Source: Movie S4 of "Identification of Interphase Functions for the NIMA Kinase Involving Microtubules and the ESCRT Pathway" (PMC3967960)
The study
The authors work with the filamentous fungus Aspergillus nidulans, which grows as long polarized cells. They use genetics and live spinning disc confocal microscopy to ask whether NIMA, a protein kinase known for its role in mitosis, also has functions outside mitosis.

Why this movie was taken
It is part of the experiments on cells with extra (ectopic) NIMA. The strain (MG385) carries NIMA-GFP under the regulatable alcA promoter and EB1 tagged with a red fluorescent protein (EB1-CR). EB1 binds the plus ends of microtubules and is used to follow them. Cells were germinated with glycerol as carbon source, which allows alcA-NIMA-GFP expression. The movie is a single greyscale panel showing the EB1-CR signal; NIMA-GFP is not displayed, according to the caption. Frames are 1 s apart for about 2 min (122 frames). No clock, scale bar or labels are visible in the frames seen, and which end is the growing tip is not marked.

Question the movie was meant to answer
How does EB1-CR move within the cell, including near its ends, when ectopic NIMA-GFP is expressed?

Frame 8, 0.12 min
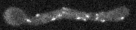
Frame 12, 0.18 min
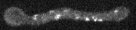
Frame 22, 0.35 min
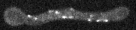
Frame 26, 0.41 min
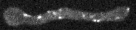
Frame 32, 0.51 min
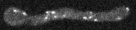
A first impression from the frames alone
EB1-CR stays on ends that reach the apex, so foci turn around the cell end and travel back inward. Frames show foci that reach the apex on one cortex, pass around it and continue inward on the opposite cortex while still bright. This is clearest in frames 25-38, about 52-70 and 108-122, and probably also occurs in frames 8-12. Established knowledge: plus ends reaching a hyphal tip usually stop growing, shrink and lose EB1. Inference: with ectopic NIMA, ends may escape this apical stop signal, by retaining EB1, avoiding catastrophe or missing cortical capture, and keep growing or be carried around the curve. That would be an interphase role for NIMA at plus ends. The movie has no control and does not show NIMA.

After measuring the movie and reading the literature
Microtubule end markers round the cell tip, fast
In one fungal cell making extra NIMA kinase, three bright spots marking microtubule ends, and probably two more, pass around the cell tip and go back inward still bright, which the source paper already reports from this same movie; by my measurement they move several times faster than the paper's average speed for such spots.

A plus end that reaches a fungal tip normally stops, loses EB1 and shrinks. The first reader saw EB1 foci round the tip and return bright. In this one cell they do: of six candidates, three are clear complete passages (starting at frames 46, 56 and 57), one is complete but dim (108-119), one has a clear departure after a six-second apical stay but an ambiguous arrival (25-38), and one (8-13) crosses below the apex instead of rounding it. Contrast falls by up to about 40% and stays well above tip noise in the bright cases. No splice or drift imitates this.

Cause and mechanism are untested here: the movie has no tubulin, NIMA signal or repressed cell. In the wild-type movie the tracker gave 26 tip-directed tracks and one inward, at about 14 um/min, close to the paper's 15.7, but that cell differs in strain and temperature. None of four other movies gave a trackable turning EB1 focus; S2 and S6 show inward traces by eye.

The source paper already reports the finding. Fig 8D is frames 55-65 of this movie with an arrowhead on one turning focus. Fig 8E shows repressed cells of the same strain with only tip-directed traces, and the Discussion links NIMA to the apical catastrophe switch. The first reader's inference is the authors' own, and their control carries it. It does not separate NIMA from tip shape: this tip is swollen, and nimA7 cells with normal tips keep one-way EB1. Neurospora EB1 also leaves the apical dome inward without NIMA manipulation.

Left over is speed. Turning foci move 2.7-5 px/s, about 36-66 um/min by the Fig 8D bar, against about 6 um/min for six slow tracks in the same tip and a published mean of 8.5. Shuffled frames rarely give such chains at the tip (mean 0.4, found 4), but across the whole cell the excess is weak or absent (18 against 9.25; 33 against 29), and two speed classes were not tested as a distribution. I infer that ends may be held and then carried or sprung around the curve. Fast growth is not excluded: Neurospora comets at 0.64 um/s were read as growth.

Verdict: a real observation, already published from this very movie. The speed is a one-cell lead for a two-colour test.

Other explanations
1. Continued polymerization alone. For: fits EB1 retention, the paper's nimA7 tubulin images and fast Neurospora comets. Against: needs about 50 um/min beside ends at about 6 um/min in the same tip. About 0.3.
2. Tip geometry, with NIMA acting through shape. For: tip 14-15 px high against 10 px behind it; the paper says nimA7 cells with WT-like tips keep one-way EB1, and both excess and loss of NIMA give reversal. Against: not tested apart from NIMA; not exclusive of the best explanation. About 0.4.
3. Mislinked or out-of-plane foci. For: E2 arrival, dim E6, possible merging at the end of E6. Against: continuity of E3-E5 and the tip shuffle test. About 0.07 for the finding as a whole.
4. EB1 carried by a motor or cargo along another microtubule. For: speed and pauses. Against: no marker to test it. About 0.15.
5. Medium effect: glycerol against glucose changes with expression (Methods). About 0.1.
6. Drift or splice: not seen.

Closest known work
Nearest: PMC3967960 (source, opened): same movie, same claim, with the control. Left as new: only the speed of the turning foci.
PMC3741187 (passages opened; Neurospora EB1 homologue MTB-3): comets move both ways in germ tubes and spore, and retrograde movement originates from the apical dome; main, apex-directed speed 0.64 um/s. Same: inward EB1 from the apex, and similar speed. Differs: other species, no NIMA manipulation, read as growth. It shows that inward EB1 from an apex does not by itself need extra NIMA.
PMC6216294 (not opened, abstract; fission yeast kinesins ensuring catastrophe at cell ends): relevant mechanism, no NIMA.
PMC4739764 and PMC3762337 (not opened, abstracts; microtubule sliding by kinesin-1 or dynein): precedent in other systems.
Nine searches returned no other A. nidulans paper on EB1 turning.

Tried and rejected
A fast class throughout the cell: 18 chains against null 9.25 (maximum 14), and 33 against 29 at length 5; not claimed. Spore end: 3 against 1.4 (maximum 3) and 9 against 6 (maximum 10), not above null, although one focus is seen by eye running from the spore end to the neck in frames 1-8. Handedness: not claimed. Automatic nimA7 directions: 3 tracks, none usable, and the script stopped there, before the other settings ran. S4 with the same tracker: 6 toward, 5 away in the tip region, missing fast turns because of the 2.5 px cap. S5 length-5 chains are below their null and are treated as false links. S2 and S3 are too slow to resolve fast turns. E1 as an apical turn: rejected.

